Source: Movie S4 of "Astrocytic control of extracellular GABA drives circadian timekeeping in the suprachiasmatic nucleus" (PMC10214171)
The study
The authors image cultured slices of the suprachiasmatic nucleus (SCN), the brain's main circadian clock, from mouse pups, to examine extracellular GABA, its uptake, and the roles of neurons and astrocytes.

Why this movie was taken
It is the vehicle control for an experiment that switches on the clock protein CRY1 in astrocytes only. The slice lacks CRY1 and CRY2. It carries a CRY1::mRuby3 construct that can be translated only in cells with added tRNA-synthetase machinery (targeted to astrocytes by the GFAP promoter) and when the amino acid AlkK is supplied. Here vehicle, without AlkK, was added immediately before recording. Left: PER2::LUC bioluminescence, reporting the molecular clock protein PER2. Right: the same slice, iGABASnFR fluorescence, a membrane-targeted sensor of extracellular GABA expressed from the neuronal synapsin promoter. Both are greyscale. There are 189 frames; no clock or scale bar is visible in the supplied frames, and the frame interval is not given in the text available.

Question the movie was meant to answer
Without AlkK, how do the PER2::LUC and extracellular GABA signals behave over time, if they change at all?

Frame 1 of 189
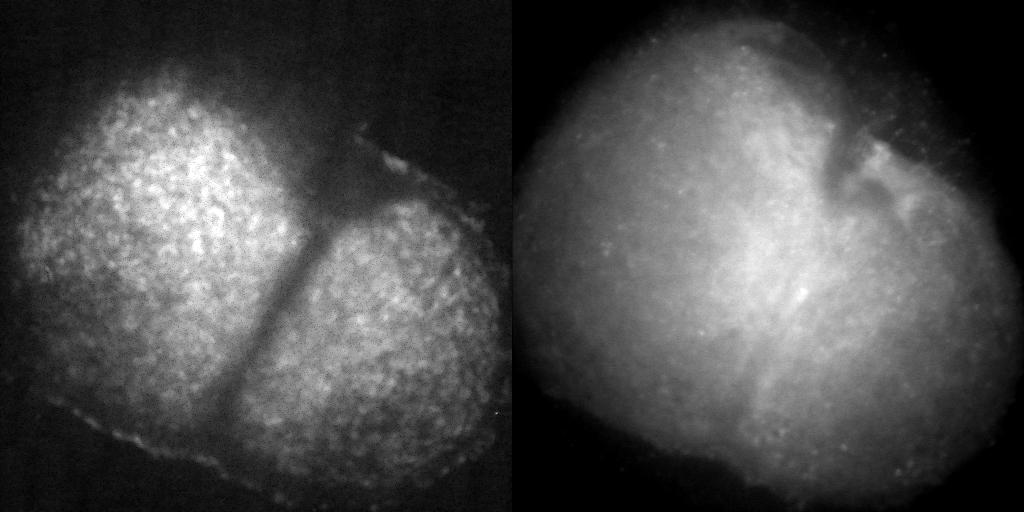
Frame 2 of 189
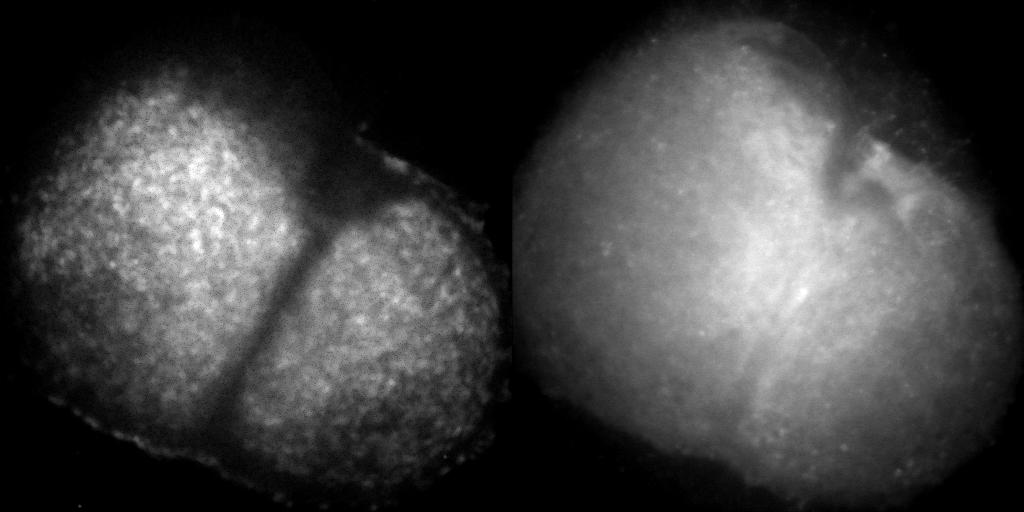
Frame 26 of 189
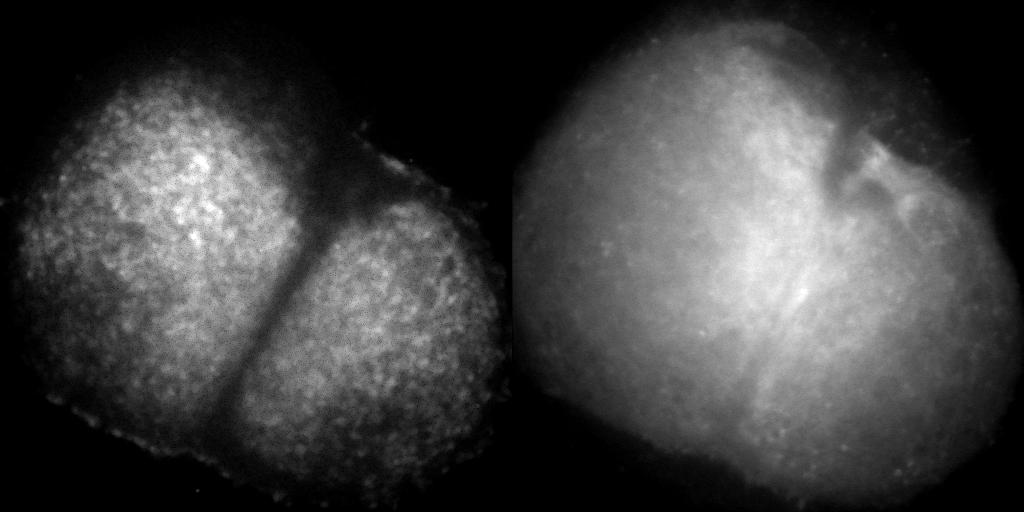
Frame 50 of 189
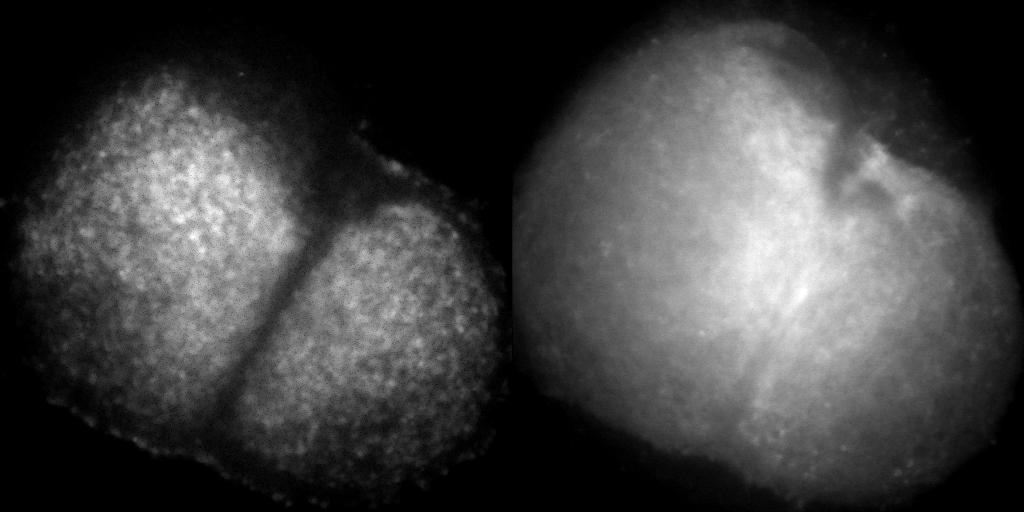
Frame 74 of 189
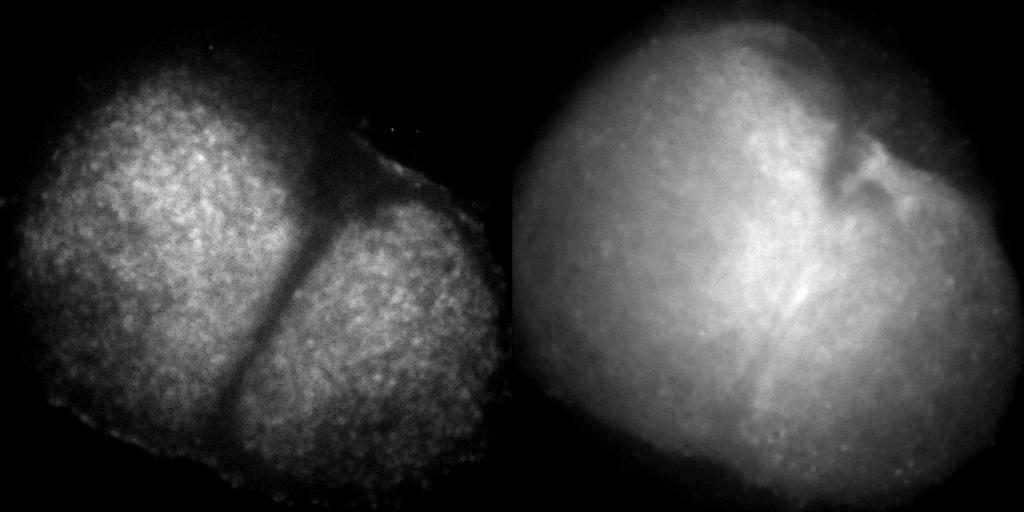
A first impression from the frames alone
PER2::LUC falls in a staircase whose pauses recur about every 50 frames, suggesting a weak, roughly daily residual rhythm without CRY. Measured in the notes and summary: the signal rises about 3% to frame 9, and the later decline pauses near frames 50-64, 98-118 and 146-170. The pause centres are therefore about 50 frames apart, or about 25 h at the inferred 30 min per frame. Simple loss of substrate or luciferase should give a smooth decline. Established: Cry-null SCN from pups can keep some coherent PER2 rhythm in some hands. Inference: a few coupled cells may keep weak collective timing. The spacing is shorter than the 56-58 frames of the AlkK slice, which argues mildly against leaky CRY1 translation. Caution: the amplitude is only about 2%, four cycles at most are covered, and describing the movie in 24-frame blocks could itself favour alternation near 48 frames. A daily temperature or handling cycle could also cause it.

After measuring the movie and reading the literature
Faint 27-hour PER2 ripple in a "clockless" slice
In one brain-clock slice lacking both CRY proteins and not given the switch-on chemical, the fading PER2 glow carries a roughly 2% ripple of about 27-28 hours, clear in one of the two nuclei, which cannot be firmly told apart from slow random drift.

Without CRY1 and CRY2 the SCN clock loop should not run, and the authors use this vehicle slice to show that it does not. The first reader noticed that the PER2::LUC glow falls in steps and suggested a weak rhythm of about 25 h.

First, what speaks against it. A regular ripple is significant in only 1 of 2 nuclei and 67 of 463 tiles, against 665 of 670 in the AlkK slice. Smooth random noise reproduces the whole-slice fit in up to 31% of simulations. There are 3.3 cycles, one slice, and no replicate movie.

The steps themselves are real. Both nuclei brighten about 2.7% to frame 9 and then lose about 30% with pauses. The period was understated: with every frame used and the trend removed, the slice gives 53-56 frames for any trend or start, about 27-28 h at the stated 30-min interval. The wild-type movie returns 47 frames and the AlkK movie 56, so the measurement works. Amplitude is about 2%, against 29% with AlkK.

A daily disturbance exists too. Both channels share jumps, mostly 48-50 frames apart, and the AlkK movie has drops exactly 48 frames apart; S1, S2 and S3 do not evidently show them. They account for about 70% of the detrended GABA-channel variance here but almost none of PER2::LUC, whose ripple survives modelling or masking them. The small daily GABA steps in this movie should therefore not be read as biology.

The corrected period changes one inference. The reader argued that a period shorter than AlkK's spoke against leaky CRY1. The periods in fact match, and the trace resembles the AlkK trace more than noise usually would (r up to 0.85, p=0.002-0.022). Leak stays open but unlikely: local phases are mixed, R=0.47 against 0.98, and the mean vehicle trace in Fig. 5F peaks near 18 and 44 h, whereas this slice peaks near 32 and 58 h. Any rhythm of similar period starting at medium addition could give the same match.

The paper calls vehicle slices arrhythmic while plotting small undulations in Fig. 5D and F. The same laboratory had described weak, poorly coordinated circadian-range fluctuations in Cry-null slices before AlkK, R=0.39; others report stronger neonatal rhythms without CRY. What is seen is a slow ripple of known kind in one slice. Whether it is an oscillator, and what drives it, is untested.

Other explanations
1. Slow correlated biological or luciferase drift with no oscillator (about 30%). For: p up to 0.31 with smooth surrogates; right nucleus irregular. Against: random-walk p<0.025; halves agree in phase; resemblance to the AlkK waveform.
2. Low-level CRY1 made without AlkK (about 12%). For: 55 frames (27.5 h) against 56 in the AlkK slice and 26.95 h in the text; correlation with the AlkK trace up to 0.85 within 8 frames, at any-lag p=0.002-0.022 against noise surrogates; amplitude about 7% of AlkK's. So the first reader's argument against leak (50 versus 56-58 frames) fails. Against: disordered in space; vehicle mean in Fig. 5F peaks near 18 and 44 h, this slice at 32 and 58 h; paper reports vehicle and baseline slices arrhythmic. Any rhythm of similar period begun at medium addition would also correlate, so this is not specific.
3. Medium addition aligns residual cell rhythms (about 5%). For: both slices start at addition. Against: Fig. 5F phase differs.
4. Daily temperature, light or handling cycle (about 3%). For: such a cycle is visible in both channels. Against: its period is 48-50 frames, it takes at most 1.4% of LUC variance, and removing or masking it leaves 54-55 frames.
5. Block-sampling aliasing: excluded as the source of the undulation, since every frame was used; it may explain the 50-frame estimate.

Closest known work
Nearest: PMC6310849 (opened, passages). Same lab and method, neuron-targeted. Before AlkK: normalised amplitude 0.05, weakly coordinated cells, nominal periods 15-34 h (mean 24.6), R=0.39, called characteristic of weak Cry1,2-null oscillations. Same: small, disordered, circadian-range fluctuation. Left as new: only a 27-28 h ensemble ripple in one vehicle slice, resembling the AlkK trace in timing.
PMC8479135 (opened, passages): neonatal Cry1/Cry2-deficient slices show PER2::LUC rhythms, 24.3 +/- 2.9 h, larger, strongly damped by day 14. Same genotype and reporter; differs in size.
PMC3835422 (opened, passages): cites tissue rhythms in neonatal Cry-null SCN, lost after weaning while cell rhythms persist.
PMC9407638 (opened, passages): cites transient short (~16 h) and weak, poorly defined oscillations without CRY.
PMC4159586 (opened, passages): Cry-null slices lack the wild-type link between spatial and temporal organisation.
PMC2953532 (abstract only): noise-induced PER2 oscillations overlapping the circadian range in Bmal1-null SCN.

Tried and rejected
Period of 50 frames: fits worse (left R2 0.46-0.54 against 0.74 at 56, data from frame 5). 24-h instrument cycle as cause: present in GABA, negligible in LUC; masking changes little. Focus or drift: shifts small in the main movie, no 55-frame term in fluorescence. Tile-specific phase reproducibility: 0.36 at 55 but 0.32 at 48 and 0.35 at 64, so not specific (0.93 in AlkK; the AlkK control-period values are also mostly high, so this test does not select period). Off-tissue background: unusable, clipped; the dim halo follows the tissue. Maywood 2011 could not be opened.

